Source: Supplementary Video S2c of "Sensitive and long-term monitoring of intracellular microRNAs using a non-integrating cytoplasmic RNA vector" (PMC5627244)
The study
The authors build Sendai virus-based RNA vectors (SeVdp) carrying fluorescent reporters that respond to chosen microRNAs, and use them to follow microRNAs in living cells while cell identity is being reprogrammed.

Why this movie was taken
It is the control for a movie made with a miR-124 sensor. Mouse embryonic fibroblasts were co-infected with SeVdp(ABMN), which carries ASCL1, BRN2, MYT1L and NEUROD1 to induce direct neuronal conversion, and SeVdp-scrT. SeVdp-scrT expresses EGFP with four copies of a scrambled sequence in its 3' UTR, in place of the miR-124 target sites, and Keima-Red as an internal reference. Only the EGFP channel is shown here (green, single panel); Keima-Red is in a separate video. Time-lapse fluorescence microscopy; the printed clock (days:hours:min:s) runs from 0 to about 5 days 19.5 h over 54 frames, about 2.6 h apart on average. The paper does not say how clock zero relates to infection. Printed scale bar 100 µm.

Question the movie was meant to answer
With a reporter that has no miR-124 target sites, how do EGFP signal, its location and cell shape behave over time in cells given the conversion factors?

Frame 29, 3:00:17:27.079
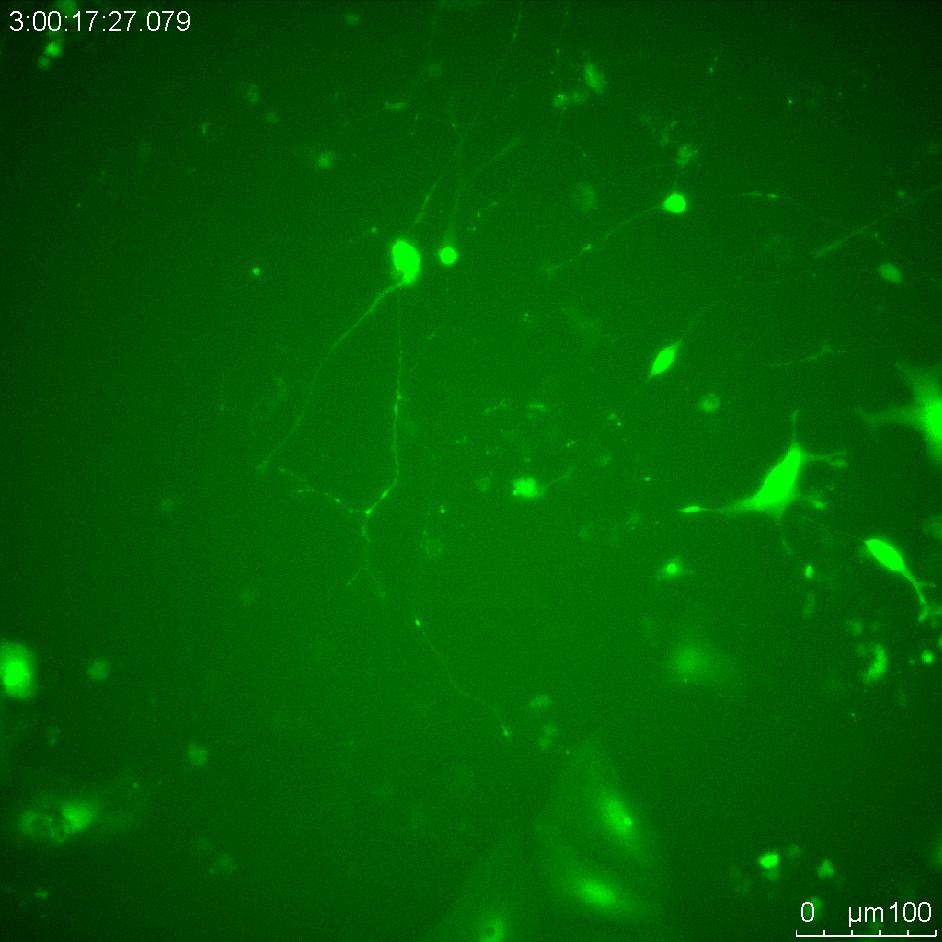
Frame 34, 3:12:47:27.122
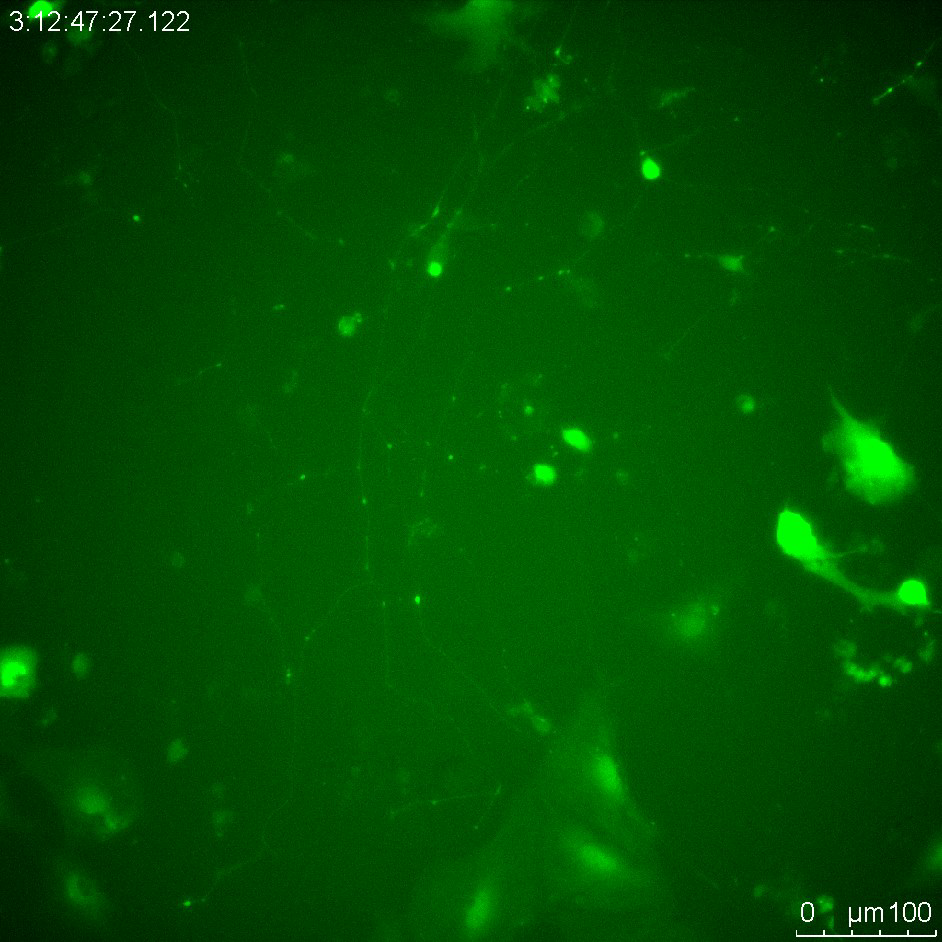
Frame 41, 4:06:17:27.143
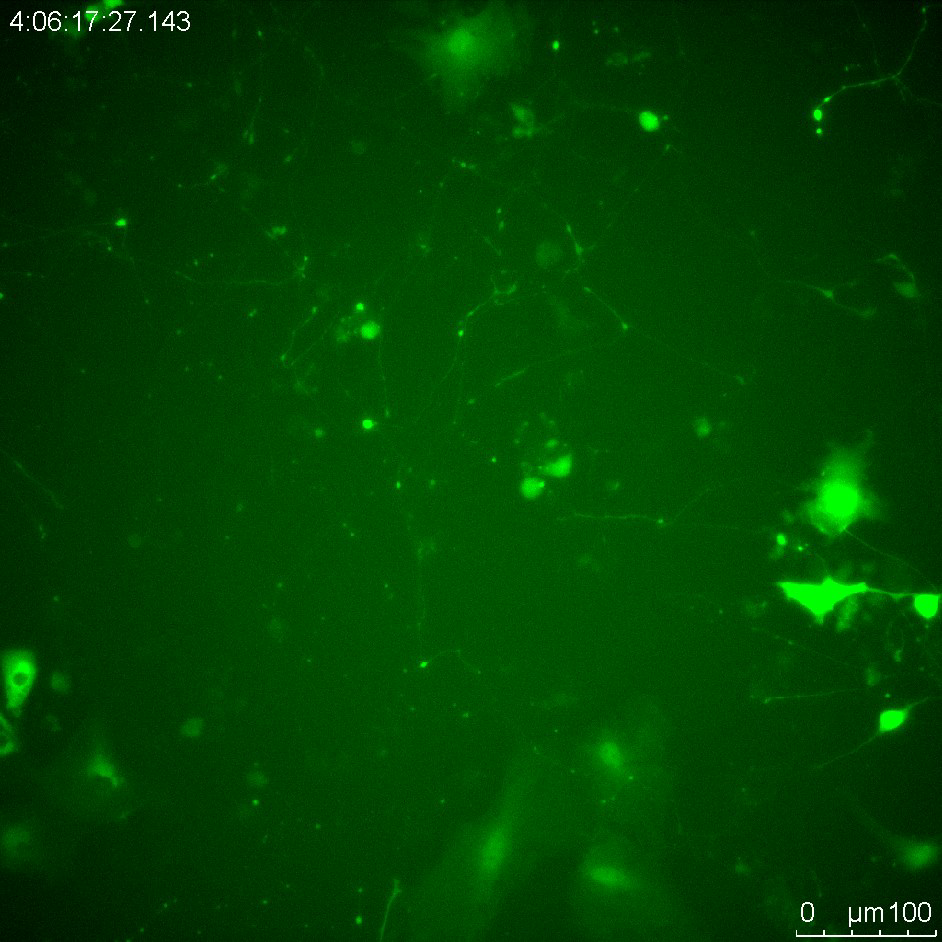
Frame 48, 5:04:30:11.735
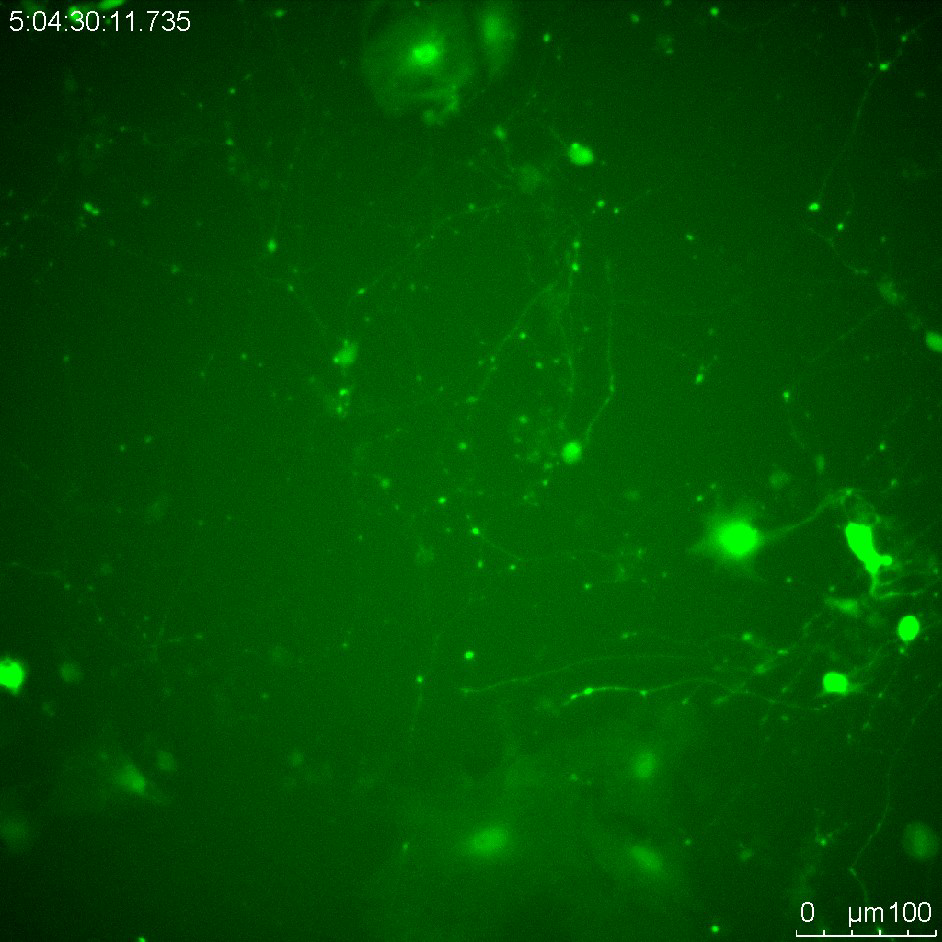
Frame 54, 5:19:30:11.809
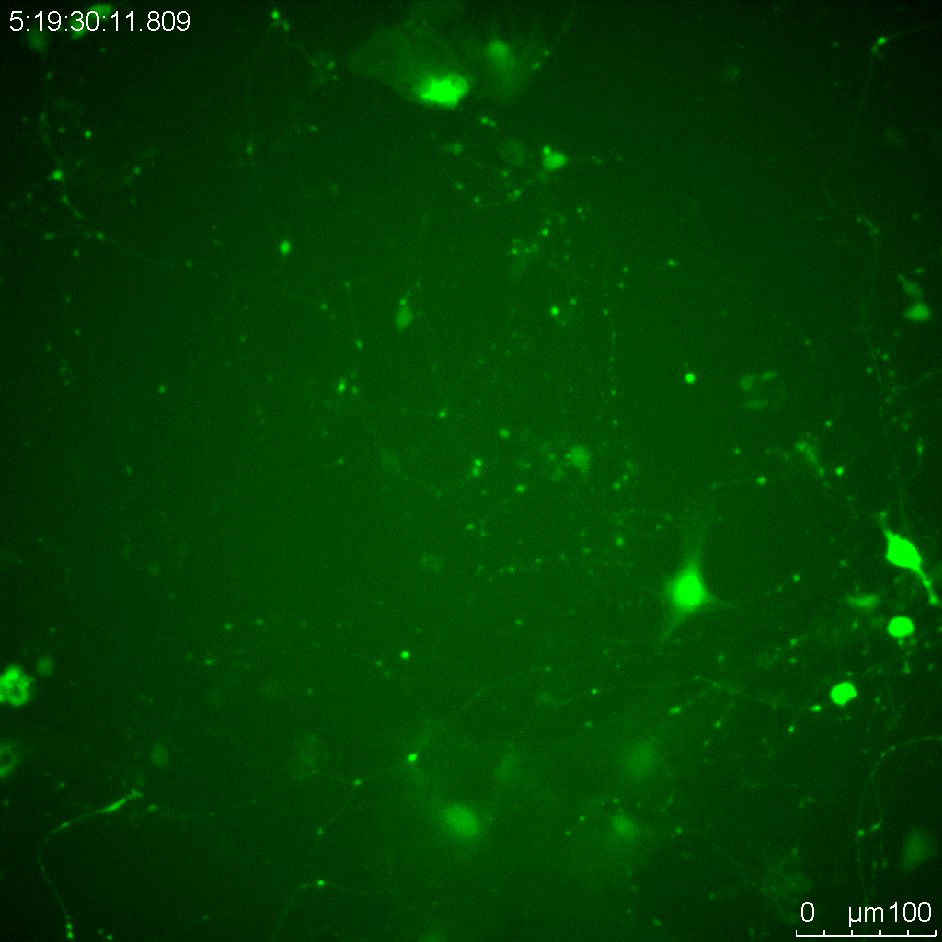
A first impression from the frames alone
A new process appears to retrace the path of a fragmented fibre. Seen: the long fibre passes through a bright dot (frames 34-37) and breaks into a column of isolated dots (frames 40-41). By frames 43-44 a continuous fine process again runs through the same dot and down to the broad cells. The dot stays bright and shifts only slowly throughout. My notes recorded a process entering from the lower edge and climbing to meet a vertical fibre, but did not ask whether it was following the dead fibre's track. Established: axons can grow along other axons and along adhesive residues. Inference: membrane or matrix left by a degenerated axon may guide the next one. Alternatives are that the original fibre never fully broke and refilled with EGFP, or that an unlabelled axon or cell edge guided both.

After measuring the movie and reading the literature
New nerve fibre joins an older, unbroken one
A new nerve-like fibre does grow up to a bright bead on an older fibre, but the red channel shows the older fibre was still in one piece, and the newcomer arrived over empty ground, ran along it briefly and left.

The claim needs three things: the old fibre must be broken, the newcomer must use its path, and that path must be empty beforehand. All three came out against it in the one event reported. The causal test, cutting a fibre and labelling its residue, cannot be run on these movies.

The stills merged two vertical fibres. The left one disappears between frames 40 and 41. The right one carries the bead and turns there to the lower right. In EGFP it is faint and beaded, so it resembles a column of dots. In Keima-Red, the paired channel of the same field, it is traceable over 90-95% of its length in frames 40-43, with no gap above 9 µm, much as in frame 37. A second measure gives 94-100%. Both measures detect the real loss of the left fibre, which falls to 13-21% by frame 43. Breaks smaller than about 9 µm stay possible.

The newcomer is real. Its tip enters at the lower edge in frame 41, forks in 42-43, reaches the bead in 44 and lies beyond it in 45. The ground below the bead was at background in Keima before it came (0.8-1.8) and bright afterwards (28.6), while the old fibre's lower arm stayed visible to the right. In frame 44 the two coincide only at the bead, for 3-5 of 224 µm. Against a mere crossing, they share 33-37 µm above the bead in frames 45-46 before parting. That stretch of the old fibre was lit throughout. The bead itself travelled about 49 µm in frames 34-42.

In the independent field S2b, one similar encounter was found. A new process arrives off the old track, then follows the upper part of a faint but still detectable fibre. A loose population test suggested reuse of vanished tracks. Requiring real absence removed this in S2d; S2b kept a small excess that was gone only under the strictest rule. Reuse elsewhere is therefore not wholly excluded.

The best reading is an ordinary encounter: a growing process meets a continuous fibre, runs along it and leaves. No retracing is about 93% likely; guidance by contact is inferred, about 70%. Growth cones moving along other shafts, zippering and crossing are described in cultured axons, and regrowth on original routes in zebrafish with glia. The source paper reports only EGFP in outgrowing neurites; Fig. 2 and the supplement show no fibre paths. Nothing new is left.

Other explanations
1. New process follows the track of fragmented F: F stayed traceable and the path below the dot is elsewhere. About 2%.
2. It follows vanished L: L really went, but only 4% of the path lies within 4 µm, p=0.38. About 2%.
3. F never broke and refilled: F never visibly broke, but this cannot explain the new thread below the dot. About 1% as a full account.
4. Lower stretch follows an earlier process P (frame 37, fragmented by 39-40) or the broad cell's edge: N43 runs 5-8 µm beside P with nothing within 4 µm; N44 median 14 µm, 6% within 4 µm, p=0.16. About 15% that either influenced it; compatible with the main account.
5. Independent crossing with no guidance: the 33-37 µm shared stretch speaks against it, but it is one event. About 25%.
6. General reuse of vanished tracks: loose test positive (S2d 0.159 vs 0.083; S2b 0.214 vs 0.072). With stricter absence, S2d none (0.137 vs 0.129-0.142); S2b a small excess (0.196 vs 0.120-0.171), absent at the strictest (0.123 vs 0.107-0.119). Detection flicker and following of faint live fibres both fit; reuse in S2b is not fully excluded.

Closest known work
Nearest: PMC5478281 (opened, passages): mouse olfactory axons in culture; describes growth cones latching onto and moving along neighbouring shafts, shafts zippering, and crossings. Same: a growing process meets, runs along and leaves another fibre. Differs: cell type, and its focus on shaft zippering. Left as new: nothing beyond another cell type.
PMC3780720 (opened, passages): zebrafish lateral-line axons regrow along original trajectories, with Schwann cells needed. Differs: in vivo, glia; here no dead track is followed.
PMC6008306 and PMC4699001 (not opened, abstracts only): pioneer axons making a path for followers; axon zippering in culture.

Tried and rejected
Registration of frame 34 directly to later frames failed (jumps to 104 px); summed frame-to-frame shifts by quadrant were used instead. The earlier estimate of 10-20 µm shared length was too short; same-frame tracing gives 33-37 µm. Loose population test rejected as open to flicker. S2b candidate: a process new in frames 46-47 has its lower part off the old track (median 19-88 µm, 0-13% within 4 µm) and its upper part on it (53-93% within 4 µm), but that old fibre was still faintly present in 45-46 (high-pass 3.0-4.0 against 5.5 in frame 41), so it is fibre-following rather than retracing. S2a too dim.

